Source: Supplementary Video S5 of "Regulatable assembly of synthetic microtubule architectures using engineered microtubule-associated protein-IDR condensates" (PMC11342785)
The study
The authors combine TPPP, a small microtubule-binding protein from oligodendrocytes, with droplet-forming disordered sequences (IDRs) from unrelated proteins, and test what the combinations do to microtubules in vitro and in living mouse NIH3T3 fibroblasts.

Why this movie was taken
It follows live cells carrying the engineered proteins over many hours, to examine them through cell division. The supplement lists TPPP-FKBP with FRB-DDX4-PixD/PixE, whose two parts are joined by rapamycin; the main text cites this video while discussing direct TPPP-IDR-PixD/E fusions, so the exact construct is somewhat unsure. Rapamycin dose and timing are not given for this movie. Red is FusionRed (the tag on the droplet-forming PixD component), green is SiR-tubulin (live microtubule stain); overlap looks yellow. Single merged panel, live imaging at 37 °C with a 60x objective. A title card opens the file. The printed clock ends at 14:15:00, probably h:min:s; frame interval not stated. Scale bar 20 µm.

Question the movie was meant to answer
How do the FusionRed and SiR-tubulin signals, and the cells themselves, behave over time, including around any cell division?

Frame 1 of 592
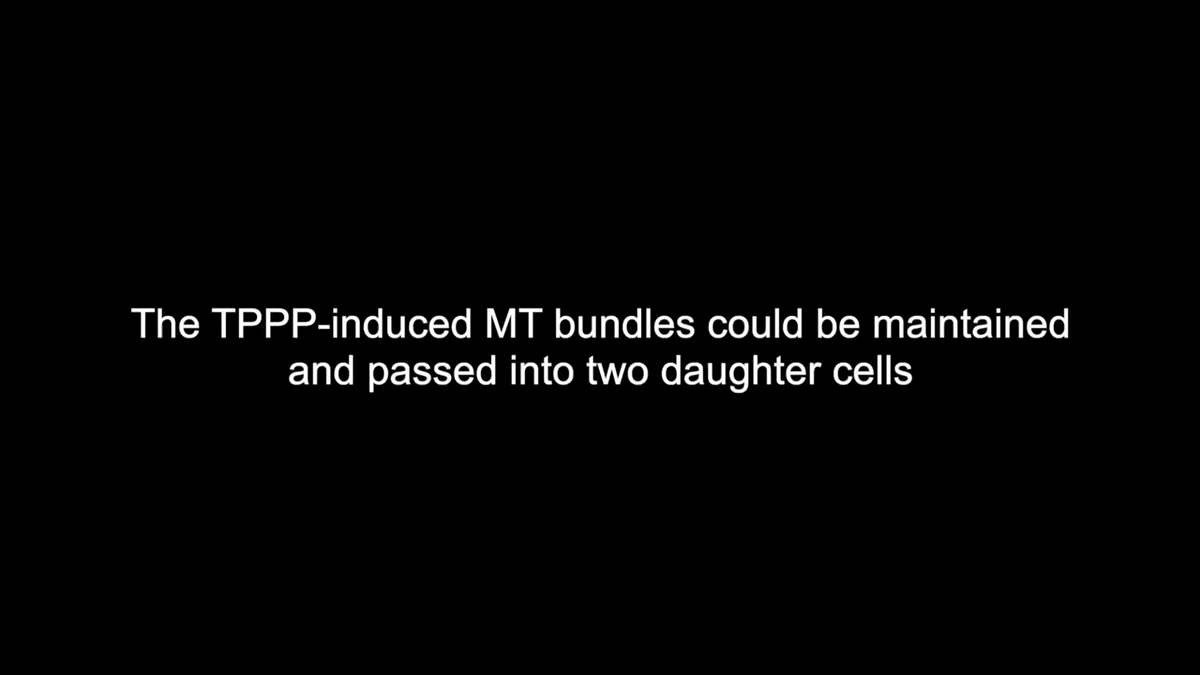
The system is a mouse NIH3T3 fibroblast whose microtubules carry an engineered crosslinker. In an ordinary fibroblast, microtubules radiate from the centrosome and turn over within minutes; at mitosis that interphase array is dismantled and its tubulin is reused to build a spindle, then the daughters regrow their own arrays. TPPP, which in oligodendrocytes binds, bundles and stabilises microtubules, is here coupled to a disordered sequence and to PixD/PixE, which promote droplet formation. The expected result is a multivalent coat that gathers on microtubules and holds them side by side, although whether this movie uses the rapamycin-joined or the directly fused version is uncertain. FusionRed reports where the PixD component sits, and SiR-tubulin reports polymerised microtubules; SiR-tubulin is itself docetaxel-derived and could add some stabilisation.

The experiment probes a conflict: division needs dynamic microtubules, while the bundles should resist disassembly. Bundles might dissolve and re-form, persist beside the spindle and be shared out, or obstruct division.

No cell is visible yet, so the starting state cannot be judged. The opening card states only the authors' conclusion, that TPPP-induced bundles are maintained and passed into two daughters, which the coming frames must support through continuous tracking of bundles across a division.

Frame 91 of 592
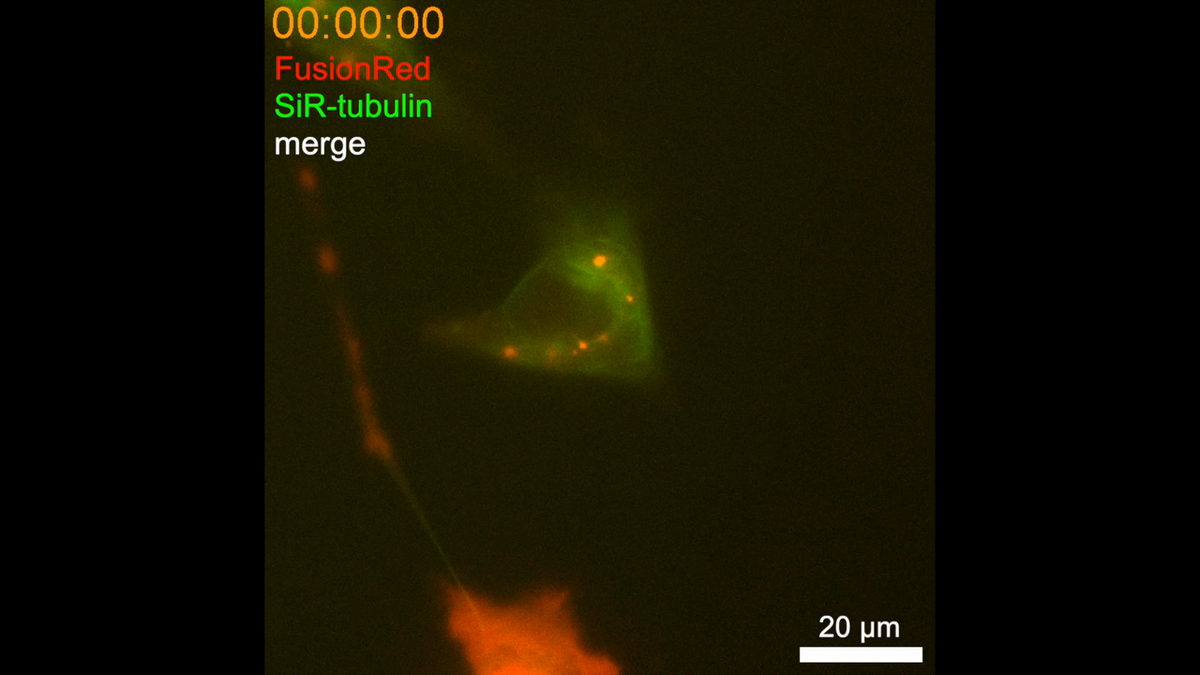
The recording starts with the central fibroblast in interphase: its SiR-tubulin-stained microtubules curve around a dark, intact-looking nuclear region and extend into the cell corners, with no spindle. Its FusionRed-tagged PixD component sits mostly in a handful of compact foci, up to about 2 µm across, around the nucleus. Several lie along the perinuclear microtubules, and a thin strand seems to join some of the lower ones. They are probably condensates attached to or resting near microtubules, although aggregates or vesicle-trapped protein could look similar. The continuous coat anticipated earlier is not evident in this cell, perhaps because expression is low or, in the rapamycin version, because recruitment is incomplete.

A neighbour has much stronger, more diffuse FusionRed, probably from higher expression, which hides its microtubules. A long, thin process with a faint tubulin strand reaches it, and FusionRed is beaded farther along; droplets on a bundle or swellings of the process could both explain this.

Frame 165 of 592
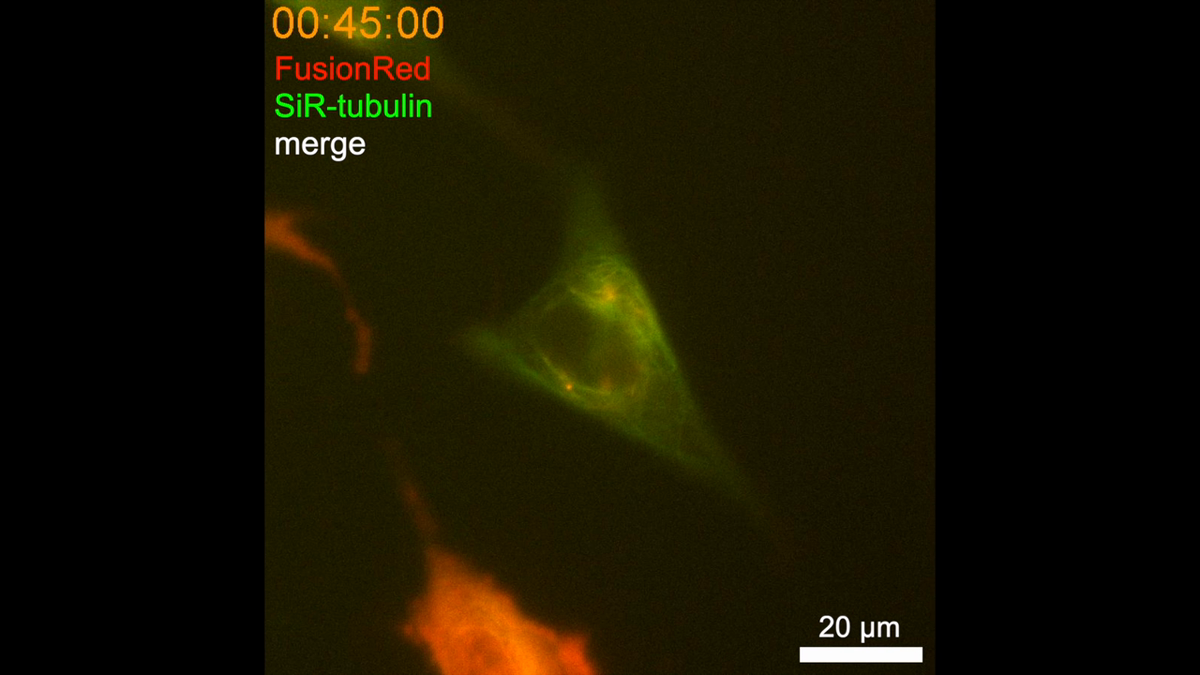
The central fibroblast has moved much of its visible PixD component from isolated foci onto its microtubules, so the coat missing at the start is now beginning to show. Within 45 minutes most perinuclear foci have faded or shrunk, while FusionRed overlaps SiR-tubulin along curved strands hugging the nucleus; one compact focus remains on such a strand. This fits condensate material spreading along TPPP-bearing microtubules, or newly joined protein being recruited if this is the rapamycin version. A focus shift could exaggerate the change, and the crisper filaments may also reflect continued SiR-tubulin uptake.

The cell remains in interphase, with a clear nuclear region, and has extended a tapering, microtubule-filled process roughly 25 µm away from the strongly expressing neighbour. Partial bundling therefore has not stopped it from remodelling its shape.

The neighbour's long process no longer spans the gap: its two visible parts are separated, probably by retraction or breakage. Curved tubulin strands now show around its nucleus.

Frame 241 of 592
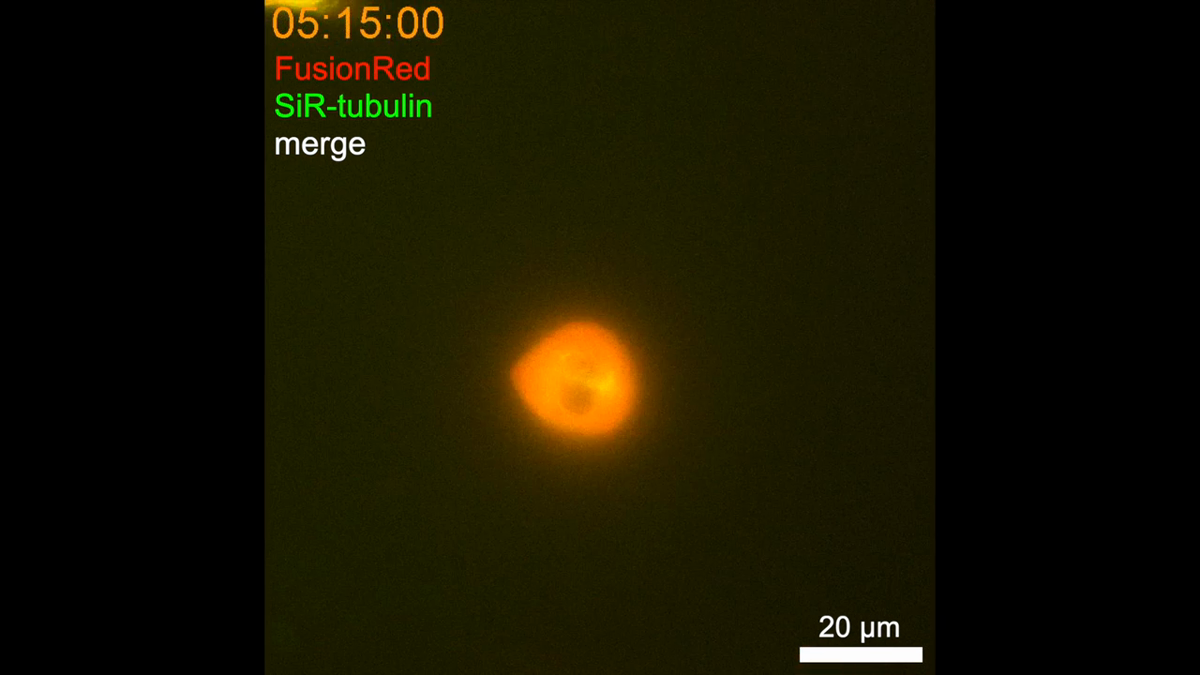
The central fibroblast builds a denser microtubule cage, then dismantles it as it rounds up, probably entering mitosis. Between 1:30 and 4:00, FusionRed increasingly overlaps SiR-tubulin in thick curved bundles that form a nearly complete ring around the nucleus. This strengthens the earlier reading that the PixD component is coating and gathering microtubules, although more protein expression or dye uptake could contribute. From about 3:00 a small focus rich in SiR-tubulin but poor in FusionRed sits at the nuclear edge, perhaps the centrosome.

From 4:30 microtubules invade the nuclear region: a straight coated bundle crosses it at 4:45, and by 5:00 several strands meet along its midline. Microtubules pressing into or over the nucleus in prophase would look like this, though an interphase bundle shifting across it could too. FusionRed also rises in the cytoplasm. In NRK cells TPPP starts to leave microtubules before the nuclear envelope breaks down (PMC7072251), so the coat may be starting to loosen.

The cell is still spread at 5:00 but a compact body about 20 µm across by 5:15, its cage no longer resolved and FusionRed largely diffuse. Two dark areas remain, separated by a tubulin-bright strip. Out-of-focus light could still hide bundles, no bipolar spindle is visible, and stress-induced rounding remains possible.

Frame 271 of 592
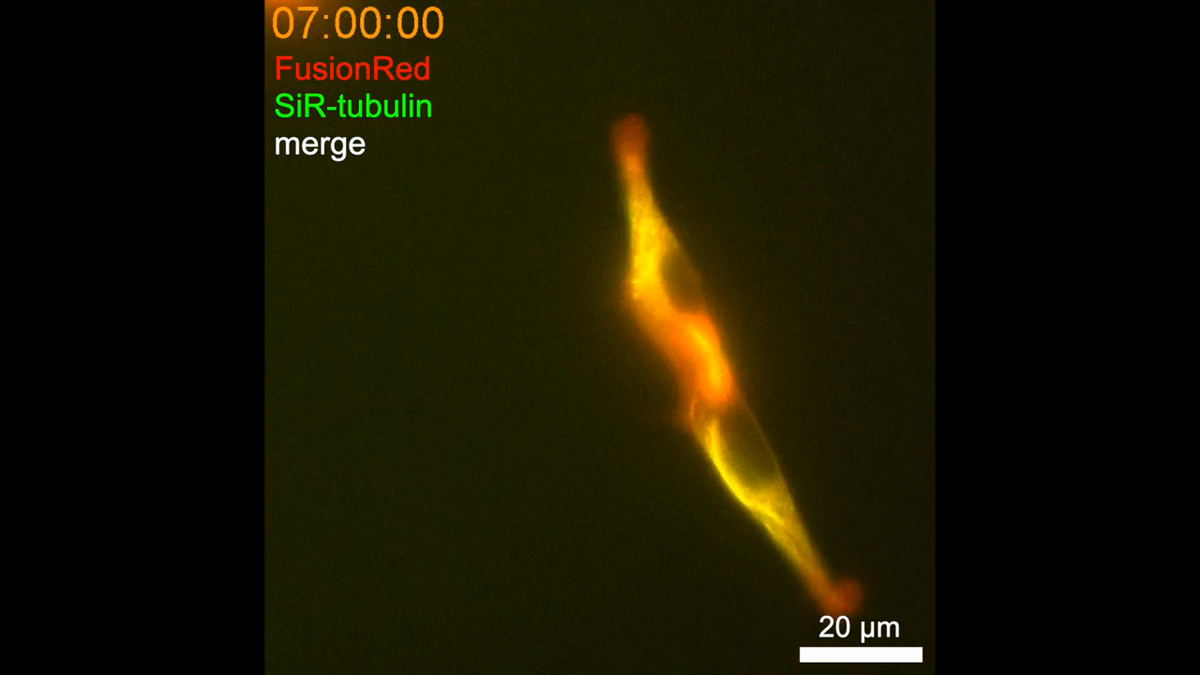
The fibroblast divides, which settles the earlier doubt: the rounding was mitotic. It is a compact sphere at 5:30 and 5:45, with one off-centre patch of brighter SiR-tubulin that is probably the blurred spindle, while FusionRed stays diffuse. By 6:00 it has furrowed into two lobes joined by a dense bar where FusionRed and SiR-tubulin overlap, most likely the anaphase central spindle gathered by the furrow and coated by the PixD component. As the furrow closes, the bar narrows from roughly 7 µm to about 5 µm at 6:15 and 3–4 µm at 6:45, then lies out of focus at 7:00; abscission is not evident.

The parental cage does not reappear. At 6:15, when both daughters have flattened and their dark nuclear regions show, they hold only fine microtubules with faint FusionRed, and no thick bundle except the bar. Thick coated bundles then form beside the nuclei by 6:45–7:00 as the daughters move apart into a thin pair about 90 µm long. The cage was therefore probably dismantled and new bundles built, rather than old ones shared out; short remnants hidden in the thicker parts remain possible. In NRK cells much of the TPPP is free from prophase to late anaphase (PMC7072251), which would allow this.

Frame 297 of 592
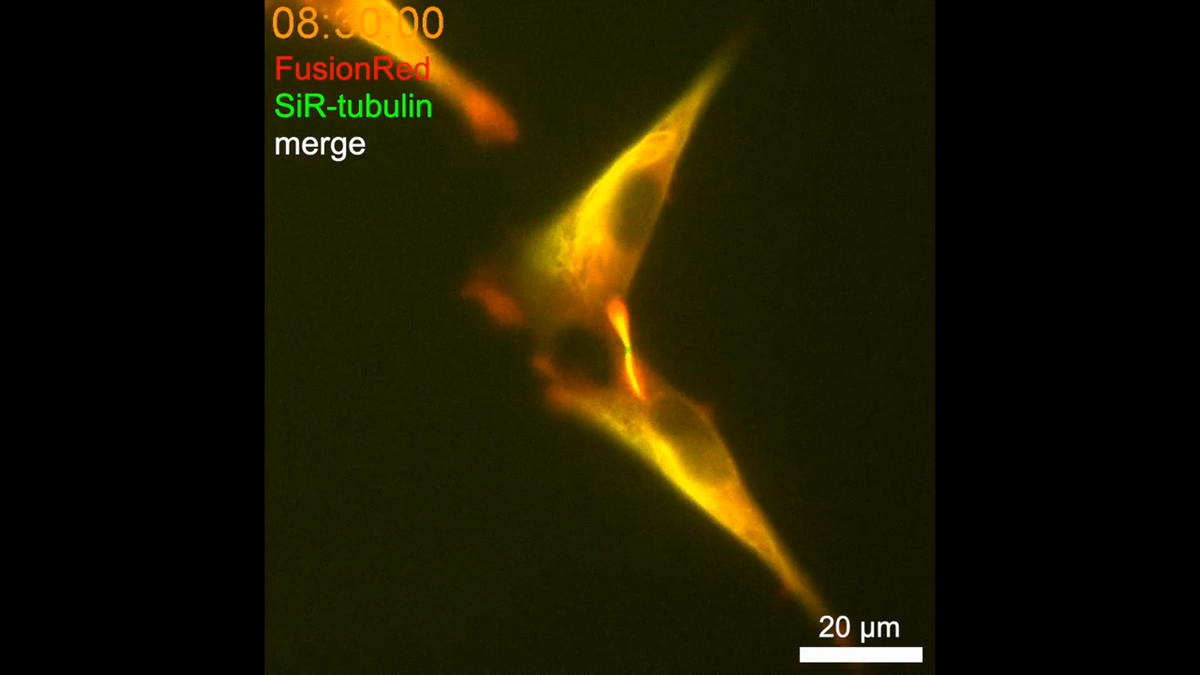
The daughters mature their connection into a true midbody bridge. By 7:30 the bar has narrowed to about 2.5 µm with a pinched centre, and by 8:15 to little more than 1 µm; it lengthens from about 14 to 17 µm as the daughters pull apart. Both arms stay strongly labelled by FusionRed and SiR-tubulin. At the midpoint both signals dip at 7:30, but from 7:45 SiR-tubulin stays almost as strong as in the arms while FusionRed still falls. In other cells this zone holds overlapping antiparallel microtubules packed in PRC1- and kinesin-rich material; that matrix probably excludes the bulky PixD component or outcompetes TPPP, while the small dye still enters. Saturated arms hide the true depth of the dip, so depletion is sure but complete absence is not.

The bridge remains intact at 8:30, about 2.5 hours after furrowing, but normal abscission can take hours, so delay is not shown. Meanwhile the daughters respread, pushing out FusionRed-rich, tubulin-poor protrusions, probably ruffling edges holding unbound protein, while coated bundles stay beside each nucleus. The construct therefore permits both a midbody and motility.

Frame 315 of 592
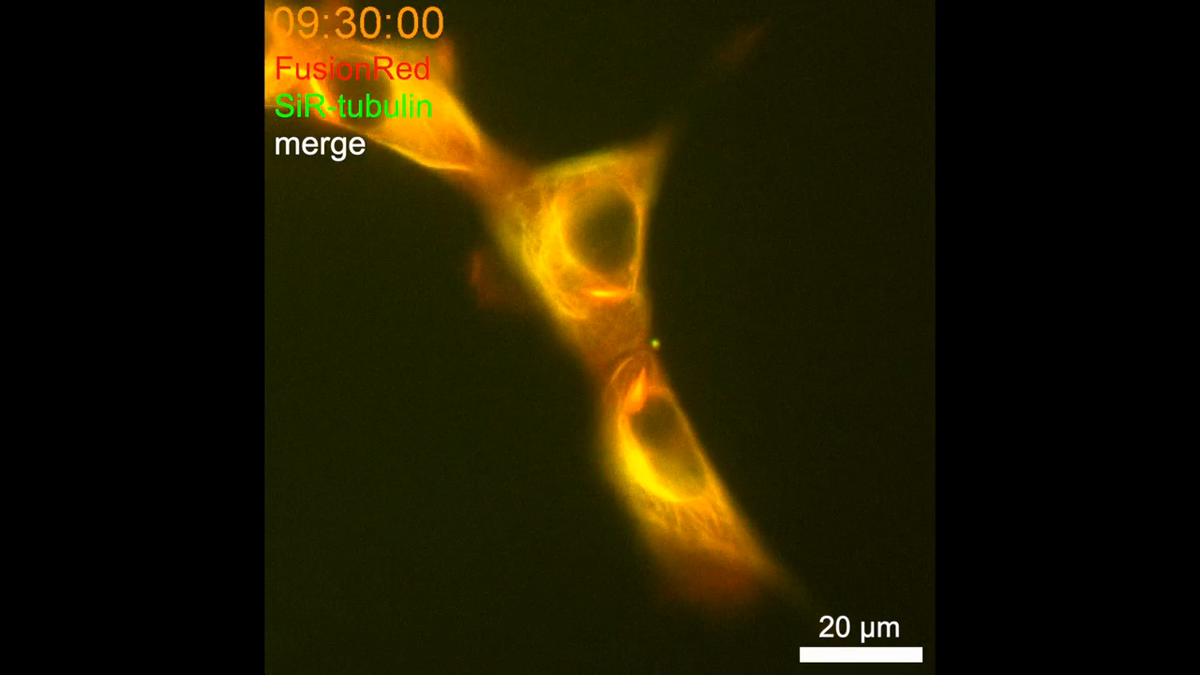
The daughters sever their bridge microtubules, the first visible step of abscission. The arms still meet at the midbody at 8:45, but by 9:00 each lies in its own daughter, nearly three hours after furrowing. A SiR-tubulin-rich cap seems to stay briefly with the lower arm, then by 9:15 sits as a separate dot, about 1 µm wide, beside the cell junction. This fits a cut on one flank and then the other, leaving a midbody remnant. The dot is relatively tubulin-rich but also carries FusionRed. The membranes are not labelled; in HeLa cells the microtubule cut precedes the membrane cut, sometimes by more than an hour (PMC10908825), so a thin membrane link could persist.

In ordinary cells, the severed arms usually disassemble. Here they persist to 9:30 as rods about 7–8 µm long coated with the PixD component, and the upper one swings to lie beneath its nucleus. TPPP crosslinking probably stabilises them, perhaps helped by SiR-tubulin. One kind of bundle is thus visibly passed to both daughters, but it was assembled during division and is not the parental interphase cage.

The upper daughter also spreads against the neighbour.

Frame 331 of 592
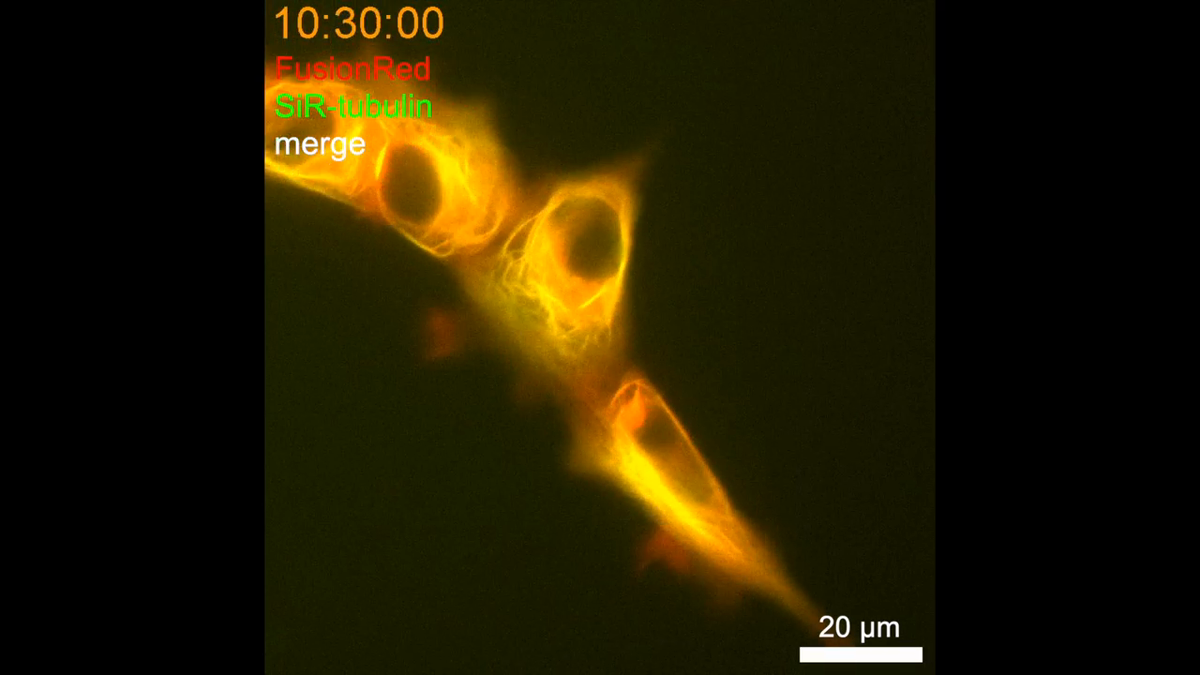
The daughters settle into interphase and rebuild their microtubule arrays, and the severed bridge arms begin to lose their rod form. In the upper daughter, the arm still lies beneath the nucleus at 10:30, 90 minutes after severing, but it has tilted and become a thinner strand with less FusionRed around it. In the lower daughter, the arm becomes a rounded FusionRed-rich patch. Slow turnover or loss of PixD component could explain both, as could rotation out of focus, so inheritance is clear but permanence is not.

The upper daughter's coated bundles now bend into waves and loops between nucleus and cell edge. Motors or confinement probably buckle long, stable bundles this way. The lower daughter instead aligns its bundles beside the nucleus and extends a long tapering process, while short-lived FusionRed-rich protrusions come and go along the cells' flanks.

The neighbour moves its nucleus toward the daughters, encircled by coated bundles. The midbody remnant is last seen at 9:45; it may have drifted off, left focus or been engulfed.

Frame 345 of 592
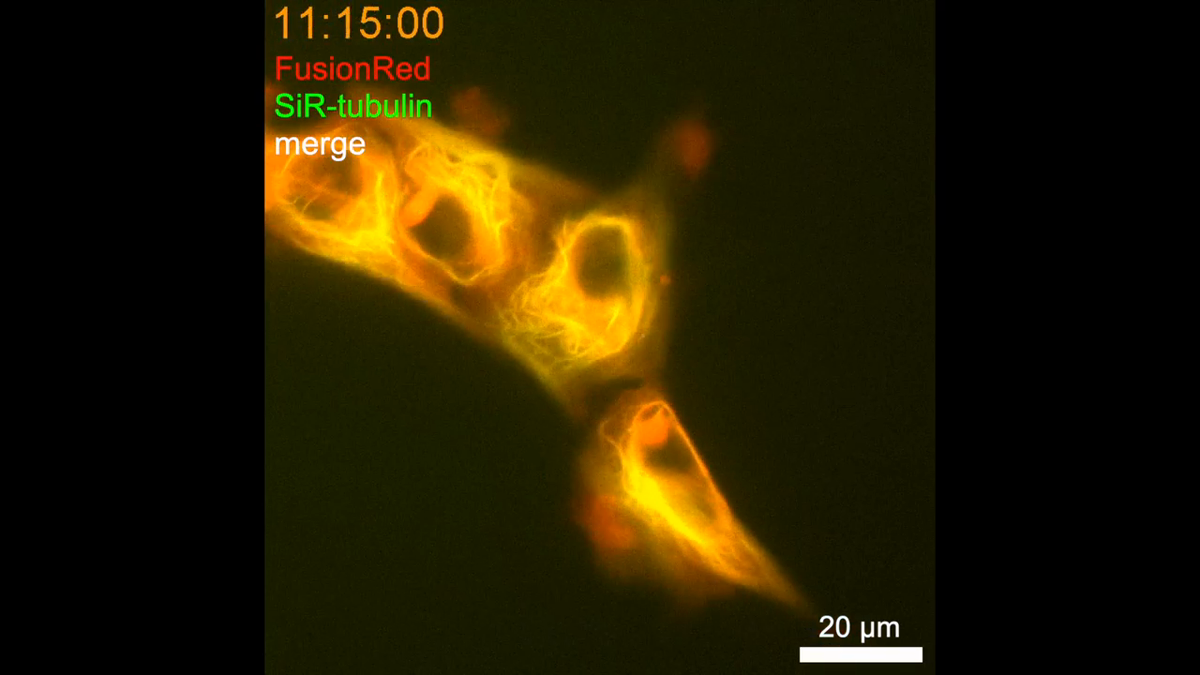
The daughters loosen their remaining contact while their coated arrays persist and bend further. By 11:15 a narrow dark gap has opened at the former junction; the lower daughter's long process looks shorter and the cell broadens, with a FusionRed-rich, tubulin-poor protrusion on its flank. Cortical contraction and fresh spreading probably drive this, so bundling still permits remodelling.

In the upper daughter, the inherited arm remains as a short strand beneath the nucleus more than two hours after severing, but seems to shorten from about 5 to 3–4 µm. Slow disassembly fits, though tilting could mimic it. The surrounding bundles stay curled, as expected if long, stabilised microtubules are being buckled.

The lower daughter's FusionRed-rich patch persists beside its nucleus. In the neighbour, a short bundle at the nuclear edge gives way by 11:00 to a thicker, FusionRed-rich body that overlaps or indents the nucleus. It could be a bundle gathering PixD component, a condensate, or a bundle seen end-on or out of focus.

